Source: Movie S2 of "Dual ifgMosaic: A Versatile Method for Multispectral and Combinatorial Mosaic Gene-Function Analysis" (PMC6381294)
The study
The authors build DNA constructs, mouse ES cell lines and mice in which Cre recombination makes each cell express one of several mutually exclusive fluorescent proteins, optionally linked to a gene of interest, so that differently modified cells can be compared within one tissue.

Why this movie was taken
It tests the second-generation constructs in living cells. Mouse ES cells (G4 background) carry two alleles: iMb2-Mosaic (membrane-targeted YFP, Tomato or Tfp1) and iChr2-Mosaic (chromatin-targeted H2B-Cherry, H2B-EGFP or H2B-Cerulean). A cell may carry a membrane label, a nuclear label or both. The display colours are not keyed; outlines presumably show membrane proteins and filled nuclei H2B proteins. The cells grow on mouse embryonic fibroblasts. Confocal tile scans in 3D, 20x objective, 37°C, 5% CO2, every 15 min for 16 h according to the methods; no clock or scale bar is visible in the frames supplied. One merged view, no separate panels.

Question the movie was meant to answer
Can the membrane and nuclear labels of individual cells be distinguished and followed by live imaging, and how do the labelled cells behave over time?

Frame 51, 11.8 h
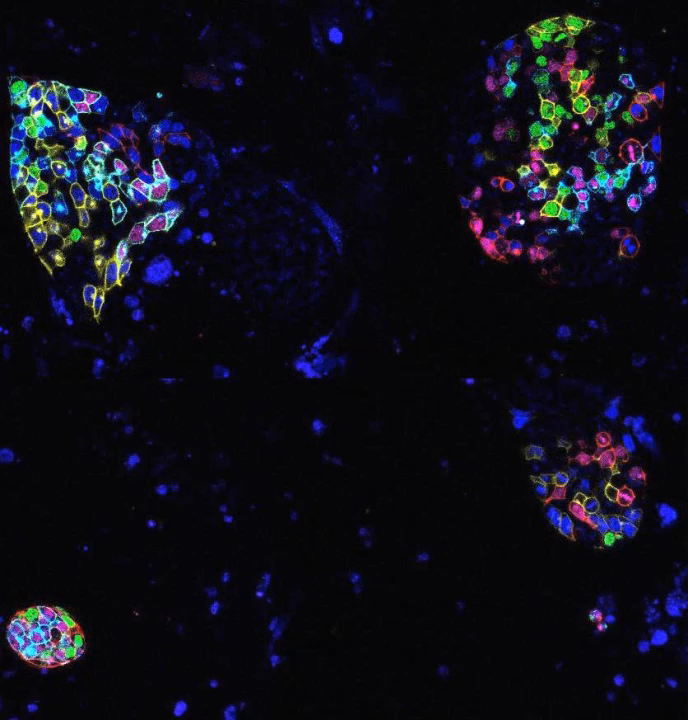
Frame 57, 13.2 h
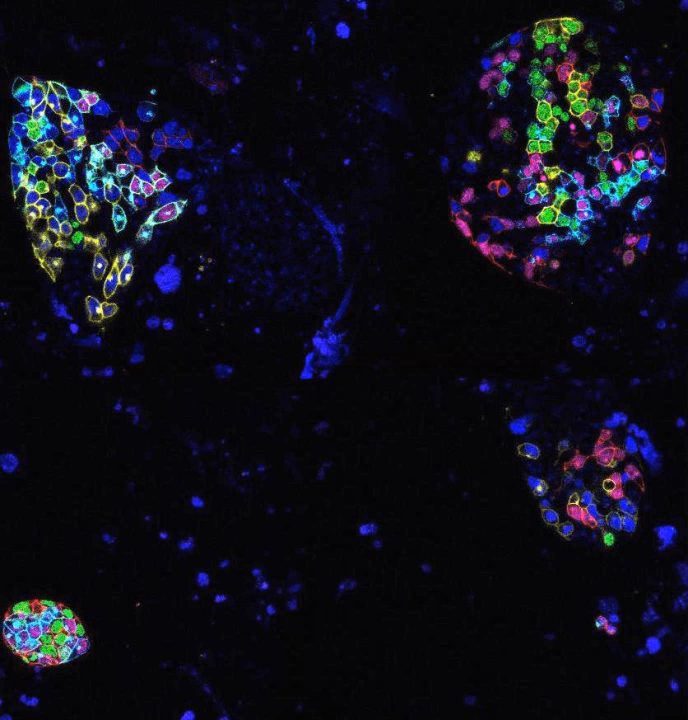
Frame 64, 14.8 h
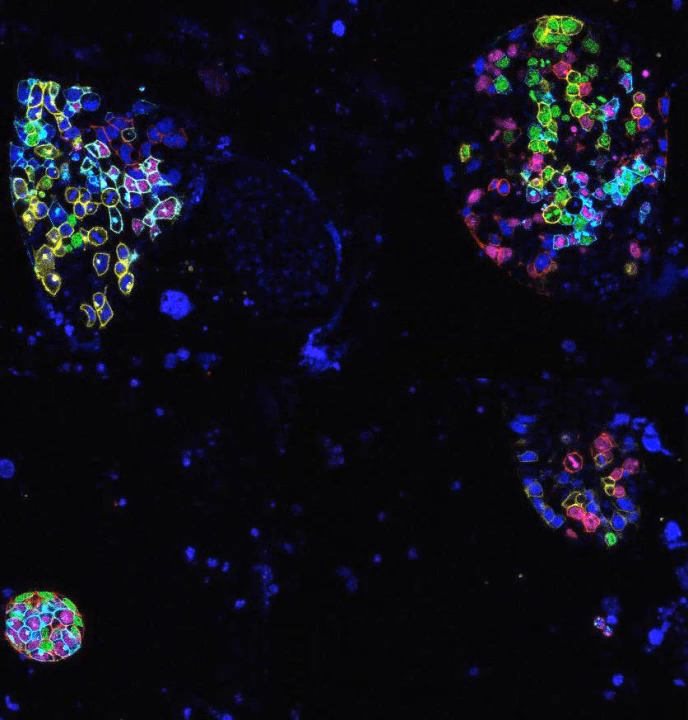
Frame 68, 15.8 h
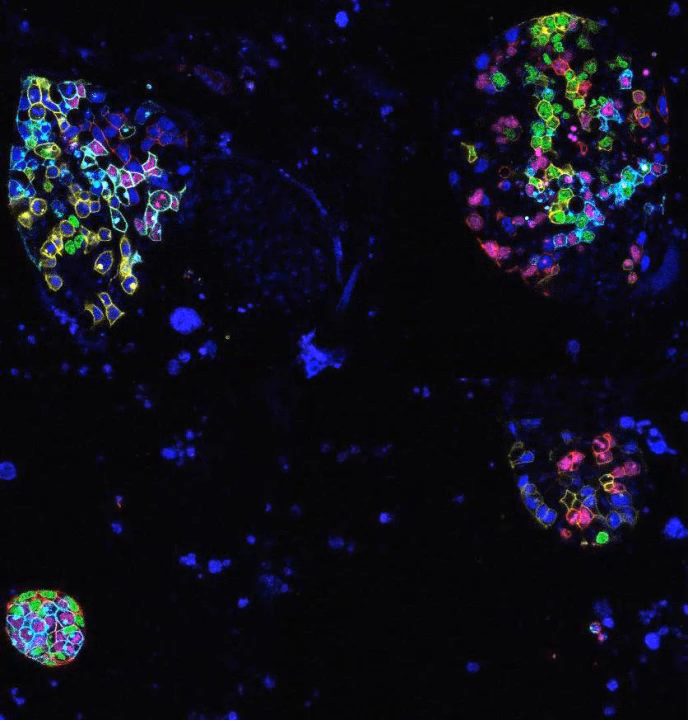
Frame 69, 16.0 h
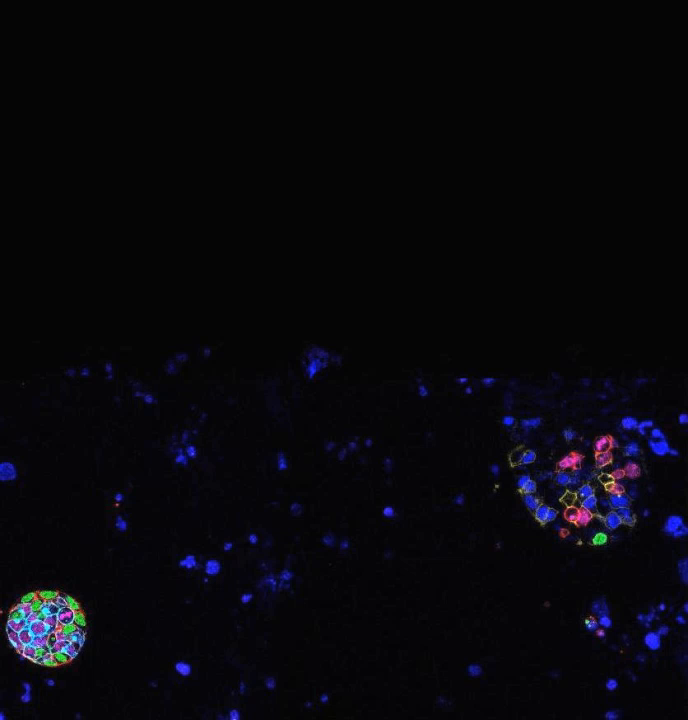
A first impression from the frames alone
A one-hour metaphase ends in death of both daughters at nearly the same time. Seen: the chromatin plate persists from 11.8 to 12.7 h and turns within the cell. Two masses lie in separate outlines by 12.9 h, the daughter nuclei fill out, and both are fragments by 14.6-14.8 h. A neighbour with another H2B label divides at normal speed meanwhile, so the delay is not regional. Inference: sisters dying together suggests inherited damage or an inherited stress signal such as p53 activation. A delay-sensing response usually arrests cells rather than killing them this fast, so death within about two hours of separation deserves attention in ES cells. Light damage or a pre-existing defect could cause both the delay and the deaths.

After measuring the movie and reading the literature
Slow-dividing stem cell; both daughters die together
In one of 21 divisions scored in a mouse stem-cell colony, a large cell stayed about an hour in metaphase instead of the usual 15-30 minutes, and both its daughters fell apart within the same 15 minutes about an hour and a half later.

What is not tested comes first. Ploidy, p53, caspase, light dose and the fates of normal divisions' daughters cannot be read from this single-slice merged movie. The cause is therefore open, and the link between slow mitosis and death rests on one cell.

The event itself is real. In the largest colony a red-outlined cell with magenta chromatin forms a plate by frame 51 and keeps it through frame 55, about an hour. The plate swings once, between frames 51 and 52. At frame 56 two chromatin masses lie in separate outlines. Both nuclei expand, then break up together between frames 62 and 63; by frame 64 no compact nucleus is left. Fragments remain in place, and a magenta body appears inside a neighbour of another colour, probably engulfed debris. Frame quality is steady.

The metaphase is unusually long here: 1 of 21 mitoses scored in this colony, the other 20 showing a plate or early anaphase in one or two frames. A close neighbour at frame 52 and same-label divisions in another colony are also fast. So label, region and frame rate do not explain the delay.

The mother has the largest fitted outline of 17 mitotic cells and a long plate. I favour a pre-existing defect that slowed metaphase and reached both daughters, at about 45%. Size alone is a poor predictor: a nucleus measured as larger sits where another cell then divides on time, and one plate is longer. Specks off the plate are near noise. Tetraploid cells can divide without dying.

The p53 idea is possible but untested. Mitotic surveillance kills descendants of slow mitoses in mouse embryos, while ES cells seem more tolerant. Reviews put activation above 60 min and lasting RPE1 arrest above 150 min. Light can lengthen mitosis, without death in the study read, and may have hurt a weak cell.

Three observations limit the link. One normally timed division may also have lost both daughters; a yellow-only cell, round for 2.5 hours, may have given two live cells; and a second long-round cell that broke in two was probably dying already. The other movie could not be scored.

The paper calls the movie nontoxic imaging; the passages, Figures 7 and S6 and the supplement examined show no division timing or death. Figures 1-6, S1-S5 and S7 were not opened. The nearest paper opened is PMC11839934. What remains new is one well-resolved example, not a rule.

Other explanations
1. Light damage causes delay and death; about 22%, may combine with the above. For: several lasers every 15 min; blue light prolongs mitosis in RPE1 cells. Against: 20 of 21 scored mitoses keep normal timing; no death even at high light in that study; the paper calls the imaging nontoxic.
2. Duration sensing (53BP1-USP28-p53) kills the daughters; about 15%. For: long mitosis then death of both sisters; kills rather than arrests in mouse embryos. Against: ES cells grow without centrioles, suggesting a higher threshold; RPE1 threshold for lasting arrest about 150 min, against at most about 100 min here; no reporter. A second review passage puts activation above 60 min, so the timing does not exclude it.
3. Death unrelated to mitosis; about 15%. For: n = 1; other cells die in the field; possible joint loss after a normal division. Against: adjacent cells survive and both sisters go in one frame.
4. Loss from the plane or wrong identity; about 3%. Against: outlines followed every frame, fragments in place.

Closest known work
Nearest, opened: PMC11839934, review; prolonged mitosis in mouse embryos leads to p53-dependent death after exit, and ES cells tolerate centriole loss. Same: long mitosis then death of descendants. Different: mutants or drugs, not an untreated ES cell. Left as new: one example of both sisters dying in the same 15 min, about 1.5 h after a one-hour metaphase.
PMC12550545 (opened): review; stopwatch active above about 60 min, lasting G1 arrest above 150 min in RPE1, death later. Different: arrest first, slower.
PMC10917421 (opened): Sass6-mutant embryos die through this pathway; ES cells still form centrioles. No sister timing in the passages read.
PMC3208627 (opened): tetraploid MEFs and cell lines mostly enter mitosis with little death and can divide in two; argues against automatic lethality.
PMC10620154 (opened): blue light prolongs mitosis in RPE1 without death.
PMC4946878 (abstract only): 53BP1/USP28-p53 arrest after long mitosis.
PMC7290028 (abstract only): p53-dependent removal of aneuploid cells in mouse embryos.

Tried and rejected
Automatic plate detection gave 568 hits, mostly ordinary elongated nuclei; replaced by an unblinded visual census. The first two radius measures hit the search limit or plate edge and are not used.
Second candidate: a Tomato/H2B-EGFP cell by the lower-right colony is round from about f12 to f24, becomes two bodies at f26, and both collapse by f30-31. Bright, condensed and apparently detached early, it may be a dying cell breaking up; not counted.
Counterexample, possible: a BD cell at x 580, y 122 divides at f20-21 after normal timing; both products fade by f24. Focus loss not excluded.
Counterexample to the size idea: the object at cell L's position is larger in interphase, and L divides on time.
A yellow-only cell is round for about 2.5 h and then appears as two live cells; without a nuclear label mitosis cannot be scored, but if it was one, a long mitosis gave living daughters.
The upper-left colony was looked at but not scored.

